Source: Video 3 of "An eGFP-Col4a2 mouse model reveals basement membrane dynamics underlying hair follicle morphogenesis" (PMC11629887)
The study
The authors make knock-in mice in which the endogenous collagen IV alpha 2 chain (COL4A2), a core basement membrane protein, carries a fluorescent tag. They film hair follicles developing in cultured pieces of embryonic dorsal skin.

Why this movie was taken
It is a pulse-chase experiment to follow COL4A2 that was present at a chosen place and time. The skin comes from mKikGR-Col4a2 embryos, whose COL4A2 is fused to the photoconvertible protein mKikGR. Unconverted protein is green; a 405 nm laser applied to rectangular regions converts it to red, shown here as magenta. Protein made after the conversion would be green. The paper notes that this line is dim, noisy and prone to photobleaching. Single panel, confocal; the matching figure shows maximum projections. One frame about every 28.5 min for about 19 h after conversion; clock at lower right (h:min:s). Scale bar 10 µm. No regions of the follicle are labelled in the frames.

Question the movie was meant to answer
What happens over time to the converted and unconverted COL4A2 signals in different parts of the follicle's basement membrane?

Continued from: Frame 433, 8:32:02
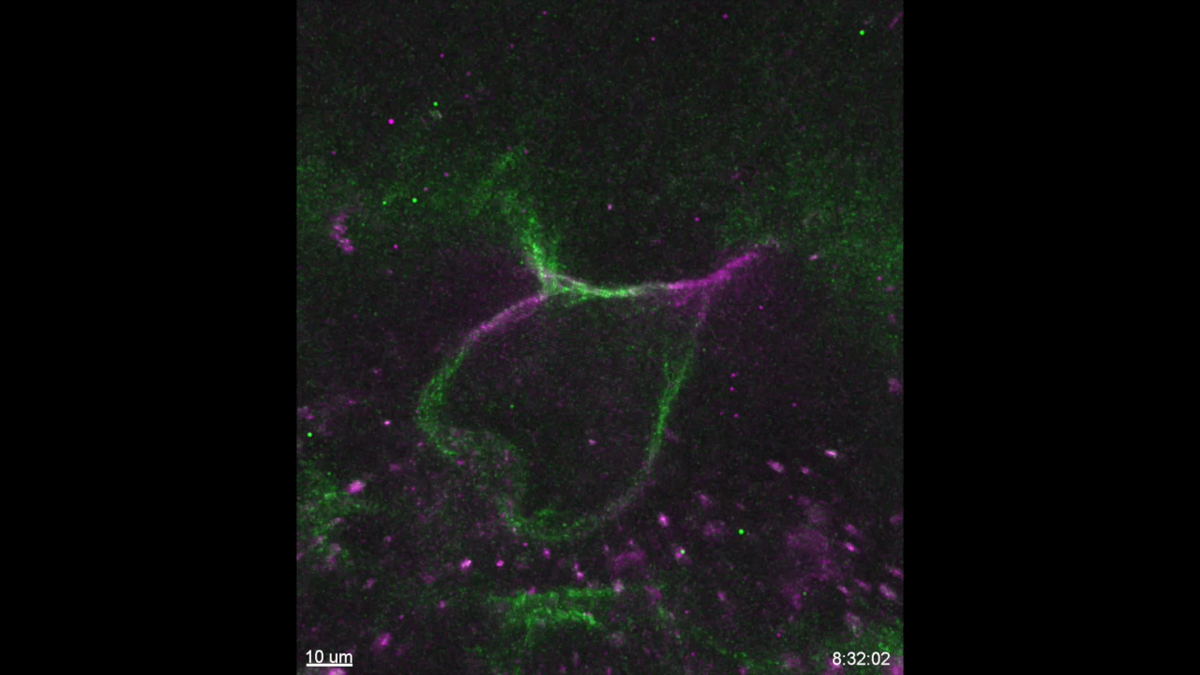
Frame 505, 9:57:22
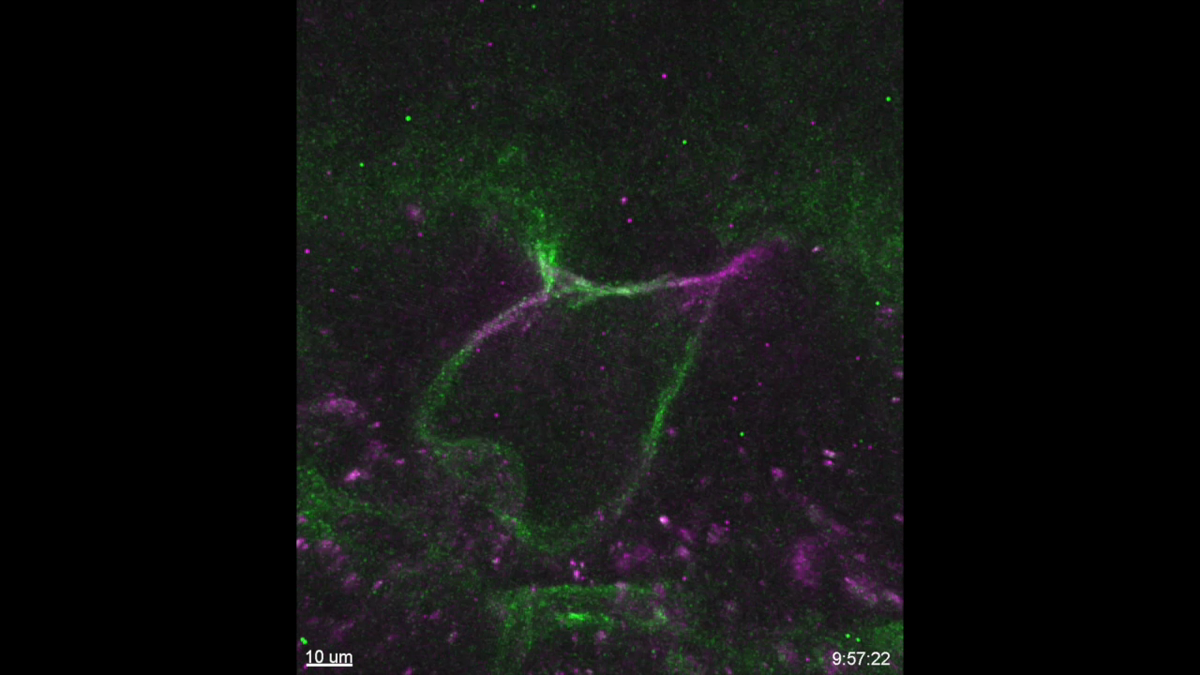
The follicle may be starting to lengthen: its lower lobe reaches roughly 2–3 µm deeper into the dermis from 9:00 onward, and looks narrower. Epithelial growth beside the hollow could drive this, but a tilted or refocused lobe could look the same.

The hollow itself stays about 10 µm deep. Its wall resolves into two edges at 9:00 and a crisp single edge at 9:28, then regains a faint outer trace, so the earlier diffuse filling was indeed depth.

On the adjacent flank, unconverted COL4A2 keeps rising within the converted stretch, which is now not much more than half converted, while its border stays in place. The sheet separates into two strands by 9:28, one paler by 9:57, and similar splitting persists at the mixed neck end; these are probably overlapping folds, superimposed on the slow addition. The marked lower patch is now mainly unconverted.

Below the follicle, unconverted COL4A2 outlines parallel walls joined at one end, strengthening the vessel interpretation. Dermal clumps again appear and vanish between frames, consistent with motile cells.

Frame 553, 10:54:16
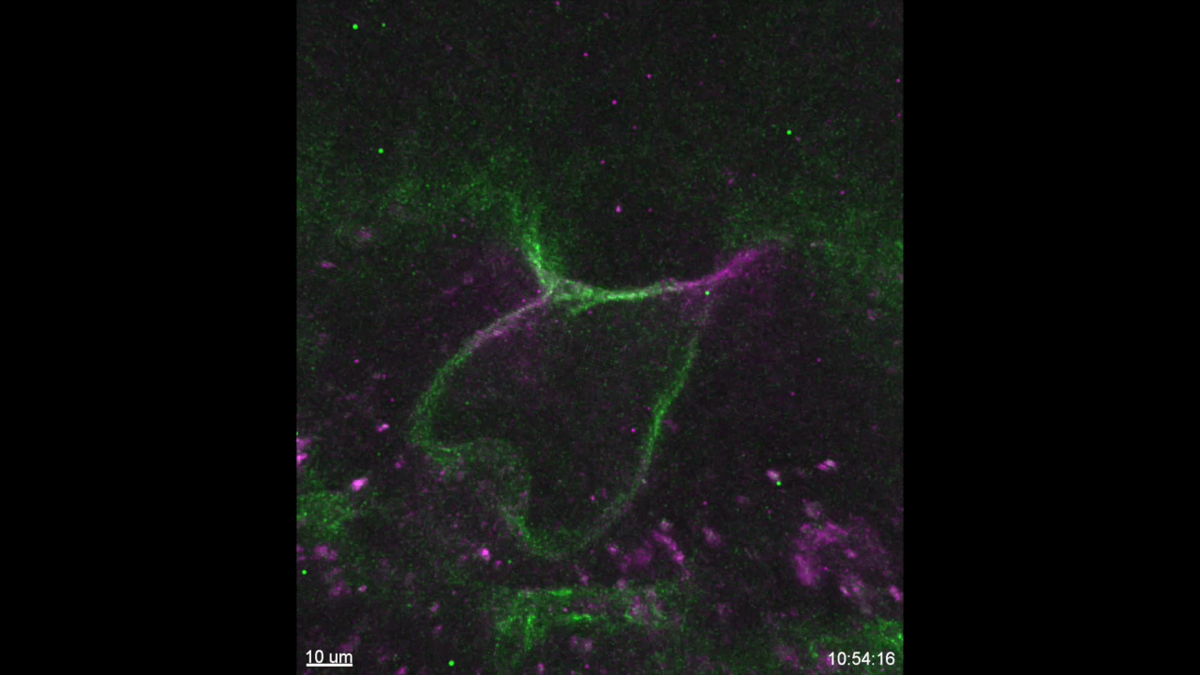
The follicle keeps the slight lengthening noted earlier: its lower lobe is no shorter at 10:25 or 10:54. Because this holds while the hollow's wall goes from a single crisp edge at 10:25 to two overlapping edges at 10:54, slow epithelial growth becomes likelier than refocusing alone. The near rim of the hollow also sits about 2–3 µm deeper relative to the neck than at 9:28, and the hollow may have deepened slightly, to 11–12 µm. The column above the neck and the presumed vessel wall strengthen with the double edge, so the wall's apparent broadening is again depth.

Converted COL4A2 beside the hollow returns to one narrow strand with its border in place, so the earlier splitting was probably depth. The marked stretch is now about half unconverted, so the sheet retains its old protein while accumulating new. The opposite lower stretch is pale and mainly unconverted; addition is clear there, but how much converted protein was lost or bleached is not. The neck line stays mainly unconverted in its middle.

Dermal clumps form a ragged arc beyond the follicle, probably motile cells, but one bright clump near the hollow stays almost still for this hour, so not all are moving.

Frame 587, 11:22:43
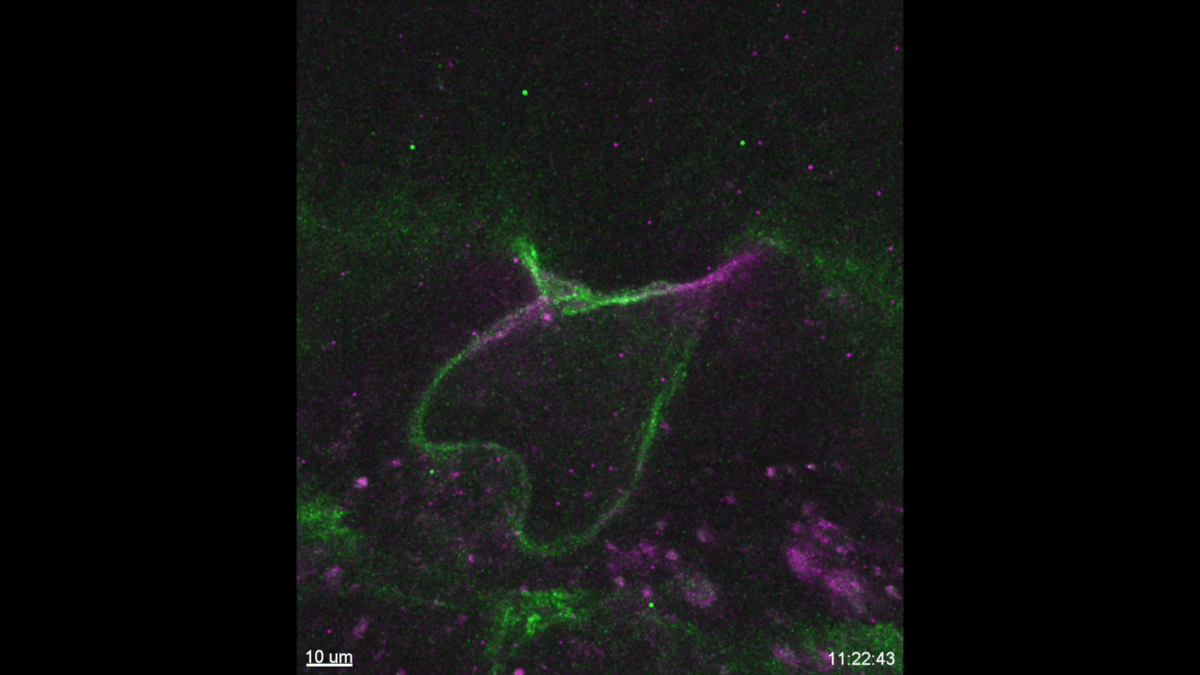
The follicle holds its shape, with no clear growth in this half hour. The lower lobe stays at the same depth within about 1 µm, and the hollow remains about 11–12 µm deep. The hollow's wall sharpens to one edge while the grainy column above the neck shortens and the presumed vessel shrinks to a patch, the same joint change as before, so depth again explains it. The lobe's earlier advance survives this shift, modestly favouring real but slow growth.

Beside the hollow, the marked flank broadens into a more unconverted outer strand and a more converted inner one, while its border with unconverted protein stays put. The mixed neck end also opens into a small loop. Both shapes fit folded or tilted sheets seen together. The overall mix along the flank, about half and half, is unchanged over this half hour, so the new strand need not be a burst of deposition on one face.

In the dermis, the ragged arc condenses into an elongated cluster and another clump appears below the lobe, probably motile cells.

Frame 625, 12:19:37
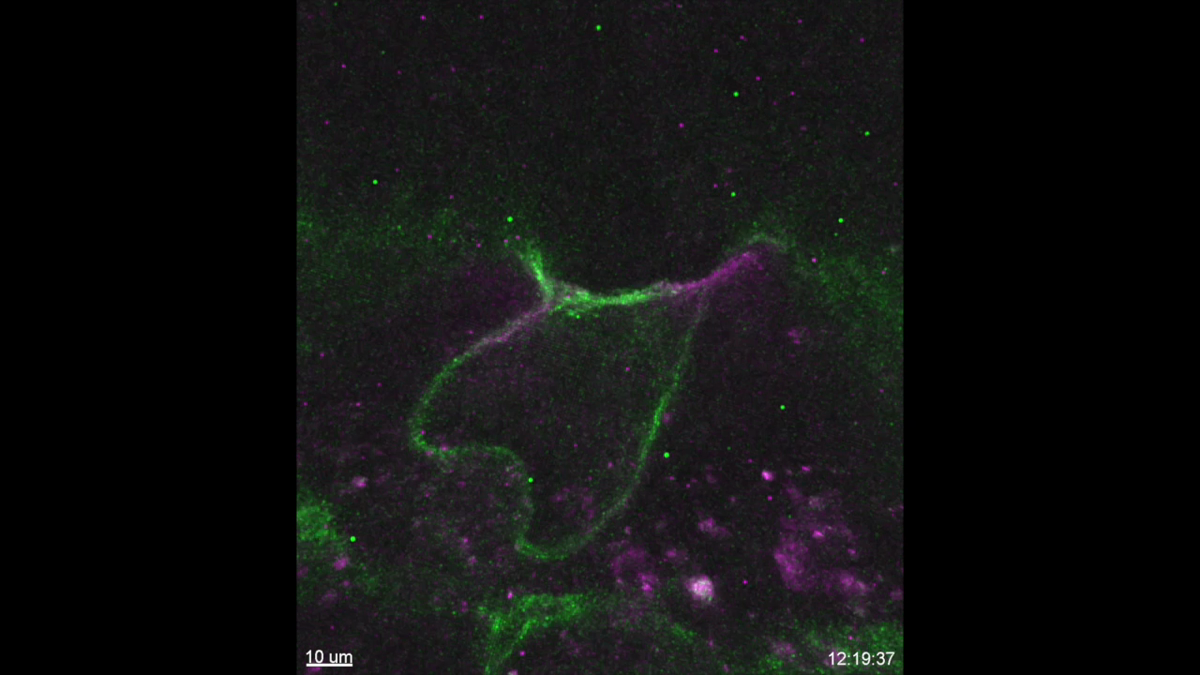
The follicle makes little visible progress this hour, while its basement membrane still holds its COL4A2 pattern with an increasing unconverted share. The lower lobe ends at most about 1 µm deeper, too little to call growth, and the hollow stays about 12 µm deep. Its wall doubles at 11:51 as the column above the neck thickens, then both sharpen again by 12:19, repeating the depth alternation.

Beside the hollow, the converted flank returns to one narrow strand with its border in place, and the loop at the mixed neck end largely closes. Both shapes therefore look like sheet geometry. The neck's middle stays mainly unconverted without clearly spreading toward the converted far end.

Below the lobe, a diffuse clump stays put but condenses into a compact, roughly 6 µm body bright in both channels, favouring a cell rounding up, perhaps dying, over released converted collagen. Ragged patches also overlie the epithelium, near the opposite flank at 11:51 and in the lobe at 12:19; whether one motile cell moved, or lies inside the epithelium, is unresolved.

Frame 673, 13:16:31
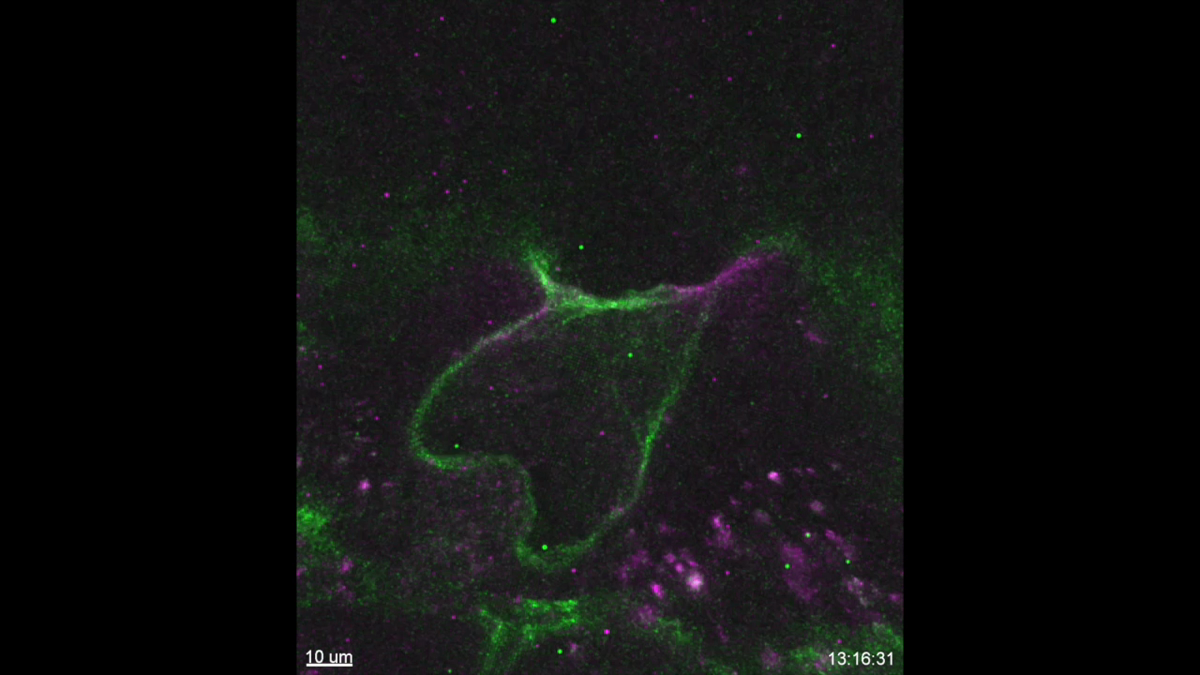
The follicle's lower lobe ends about 2 µm deeper by 13:16, but the hollow's roof and the middle of the neck also sit deeper, so most of this is tissue drift. True lengthening over this interval is about 1 µm at most, consistent with slow growth but not demonstrating it.

The opposite flank now forks, with a faint strand of unconverted COL4A2 running from mid-flank up over the epithelium. It is absent at 12:48, so a curved wall coming into view is likelier than a new sheet laid down within half an hour.

Converted COL4A2 remains dominant at the far neck. Beside the hollow the border holds, but the marked flank now carries slightly more unconverted than converted signal, the reverse of its state at conversion. The neck's mainly unconverted middle fans into strands, fitting folded membrane to which protein has been added.

The compact dermal body elongates by 12:48 and then shrinks among small bright puncta. Fragmentation would suit a dying cell, but its elongation weakens my rounding-up reading; a vesicle-rich motile cell fits as well. The patch in the lobe is gone.

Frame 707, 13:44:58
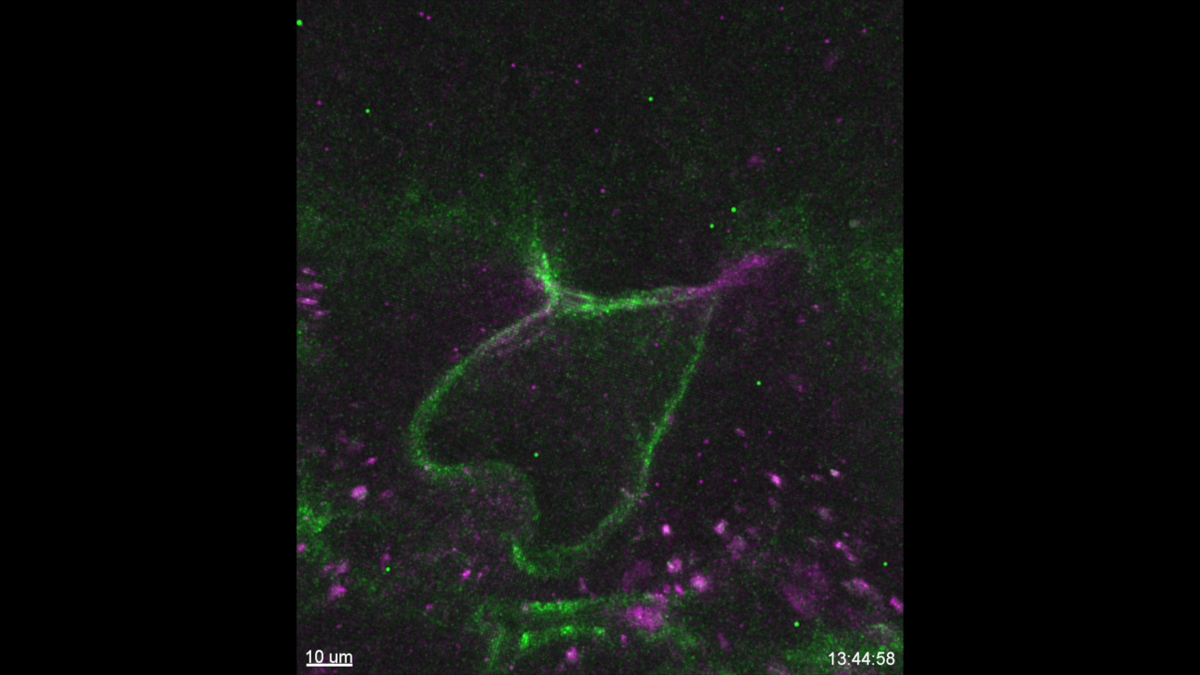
The follicle shows no clear growth in this half hour, and its basement membrane keeps its COL4A2 pattern. The lower lobe ends about 1 µm deeper, but the hollow's roof shifts by a similar amount, so drift accounts for it. The hollow's wall becomes fainter and rounder while the column above the neck stretches upward, probably another depth change.

On the opposite flank, the unconverted strand that forked over the epithelium is nearly gone, supporting a curved wall passing through the imaged depth. Beside the hollow, a paler mixed strand now runs just inside the marked flank. The border holds, so a folded or tilted sheet probably makes the strand, while the flank itself stays mainly unconverted as protein accumulates.

The presumed vessel resolves into two parallel walls of unconverted COL4A2. Nearby, the compact dermal body dims but stays within about 1 µm, and several other puncta barely move. My emphasis on motile cells was therefore too broad: some signals are probably in resident cells or debris. A ragged patch beside the vessel brightens in place.

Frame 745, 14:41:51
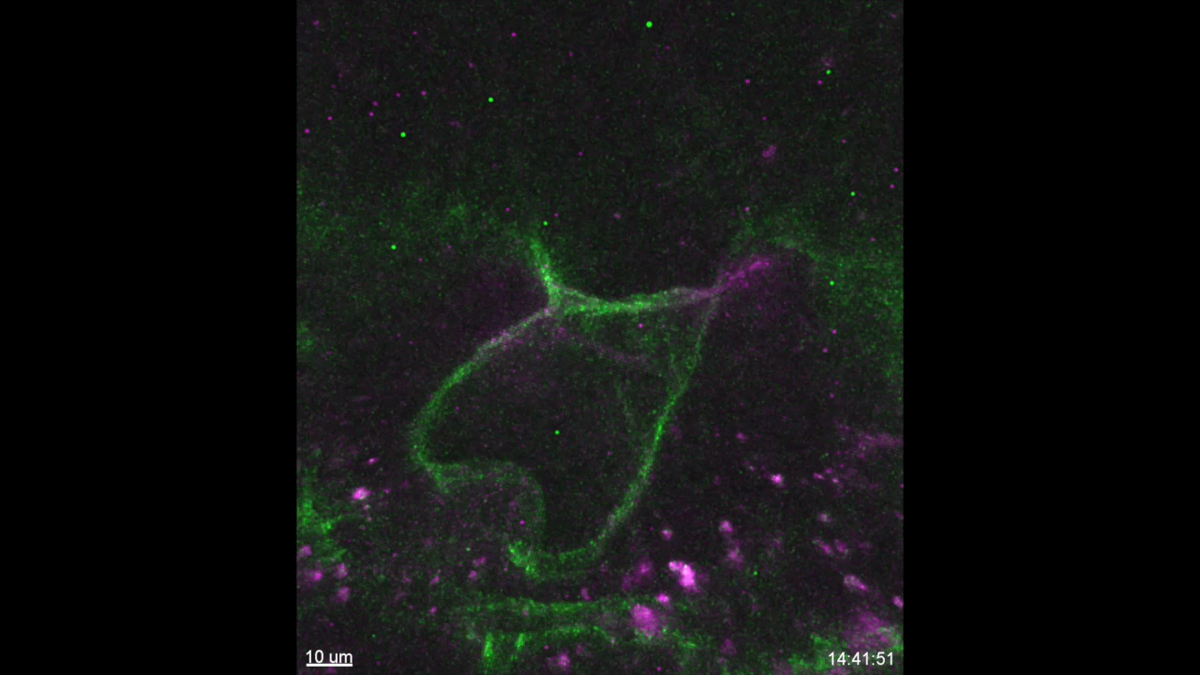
The follicle's basement membrane keeps its COL4A2 pattern, and growth over this hour is not resolved: the lower lobe and hollow's roof end within about 1 µm of their earlier depths. The hollow's inner wall shifts 1–2 µm toward the opposite flank, too little to call deepening.

Faint strands now cross the epithelium. An unconverted one leaves the opposite flank by 14:13, and by 14:41 a pale converted one slopes from beneath the mixed neck end. Together they probably trace another face of the same curved sheet. Converted protein again lies nearer the neck and unconverted protein lower down, so the marked band probably continues through depth; neither strand need be new collagen. Beside the hollow, the marked flank is pale and mixed, unconverted signal now exceeding converted, but its border holds.

The presumed vessel's paired walls include a short downward branch, strengthening that interpretation. In the dermis, puncta near the lobe give way to one bright clump by 14:13 that then elongates in place, possibly a cell gathering vesicles or debris, while ragged patches shift farther away, consistent with motile cells.

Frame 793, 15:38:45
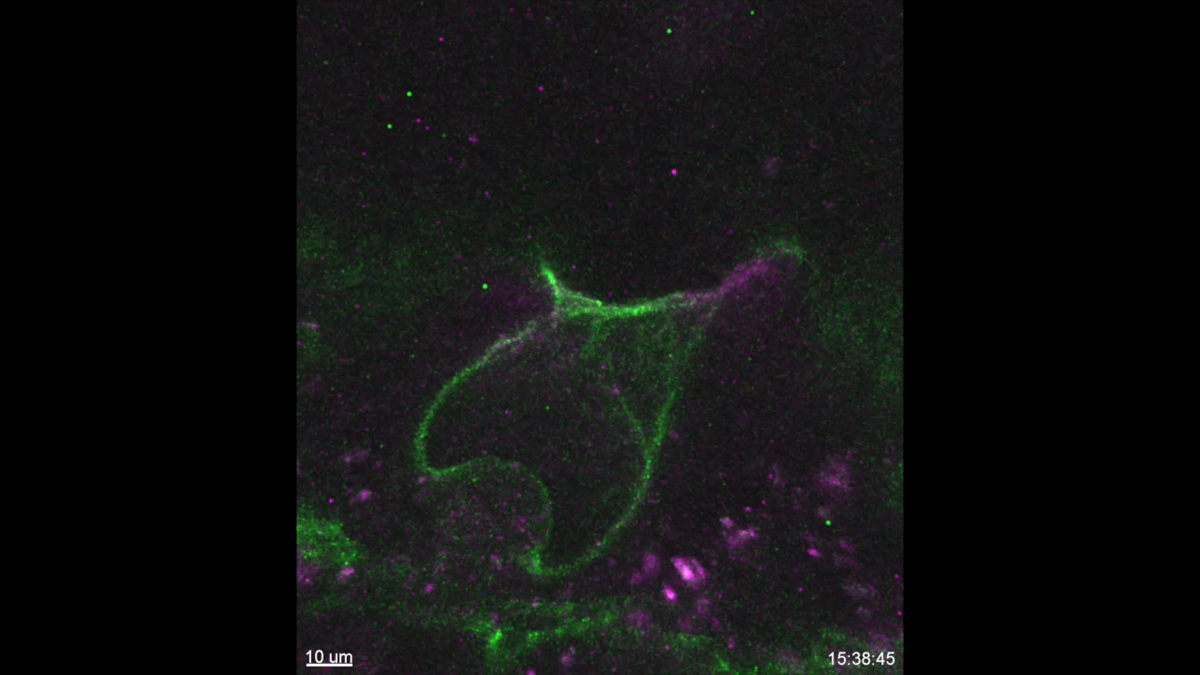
The follicle's near rim now advances, reaching about 2 µm deeper relative to the neck by 15:38, and the hollow beneath it deepens from about 13 to 15 µm; the lower lobe ends within about 1 µm of its earlier depth. By 15:10 the hollow's wall sharpens to one smooth edge, while the column above the neck shortens and the presumed vessel's paired walls fade. This repeats the depth alternation, so the apparent 2 µm widening, slimmer lobe and part of the deepening are provisional. Faint mixed speckle inside the hollow suits condensate cells, whose collagen IV basket is known from other mouse skin (PMC10557719), but they are unlabelled here.

The opposite flank now forks clearly. Its inner strand sharpens as the outer upper edge blurs, and grainy unconverted COL4A2 lies between them, probably a curved face seen obliquely. At 15:10 this strand's upper end is pale and partly converted, supporting a marked band that continues through depth. The sloping converted strand disappears in the same step. Beside the hollow, the marked flank stays mainly unconverted with its border in place.

Near the lobe, the brightest dermal clump stays within about 1–2 µm, favouring a resident cell or debris, while the large clump beside the presumed vessel fades.

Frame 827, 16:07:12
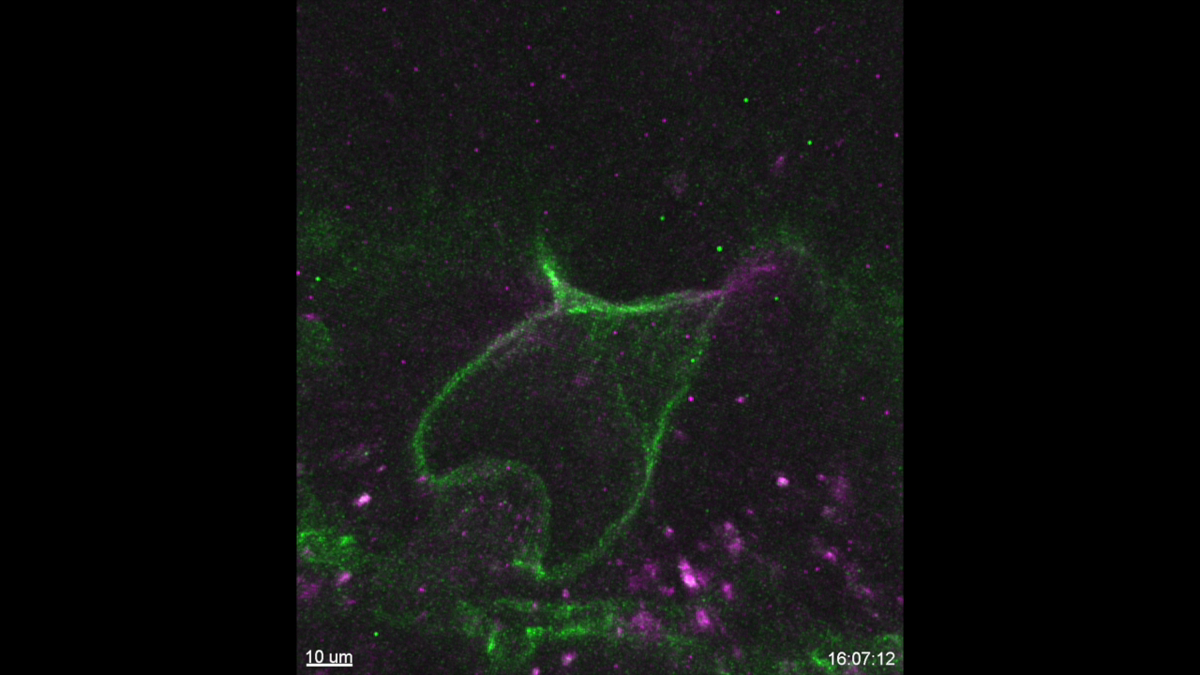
The follicle keeps its cupped shape, with little growth this half hour: the lower lobe stays within about 1 µm, as does the hollow's roof. The hollow's wall broadens into a diffuse band while the column above the neck lengthens and the presumed vessel's paired walls and short branch return, the familiar depth alternation. The near rim nevertheless keeps its deeper position and the hollow is still about 15 µm deep, so the deepening seen at 15:38 survives the change in depth and is probably real, as epithelium extending down beside the condensate would predict.

On the opposite flank, the inner strand fades to a trace while the outer edge sharpens and can be followed, faintly, up to the far neck. This reverses the previous step, favouring two faces of one curved wall over remodelling. That flank also bows outward by up to 2 µm near the fork, which could be the same depth effect.

The far neck is now faint but still almost purely converted. Beside the hollow the marked flank is mainly unconverted, and a diffuse inner strand reappears without shifting the border.

Near the lobe, the brightest dermal clump changes shape in place, and another compact body appears farther off, with no traceable origin.

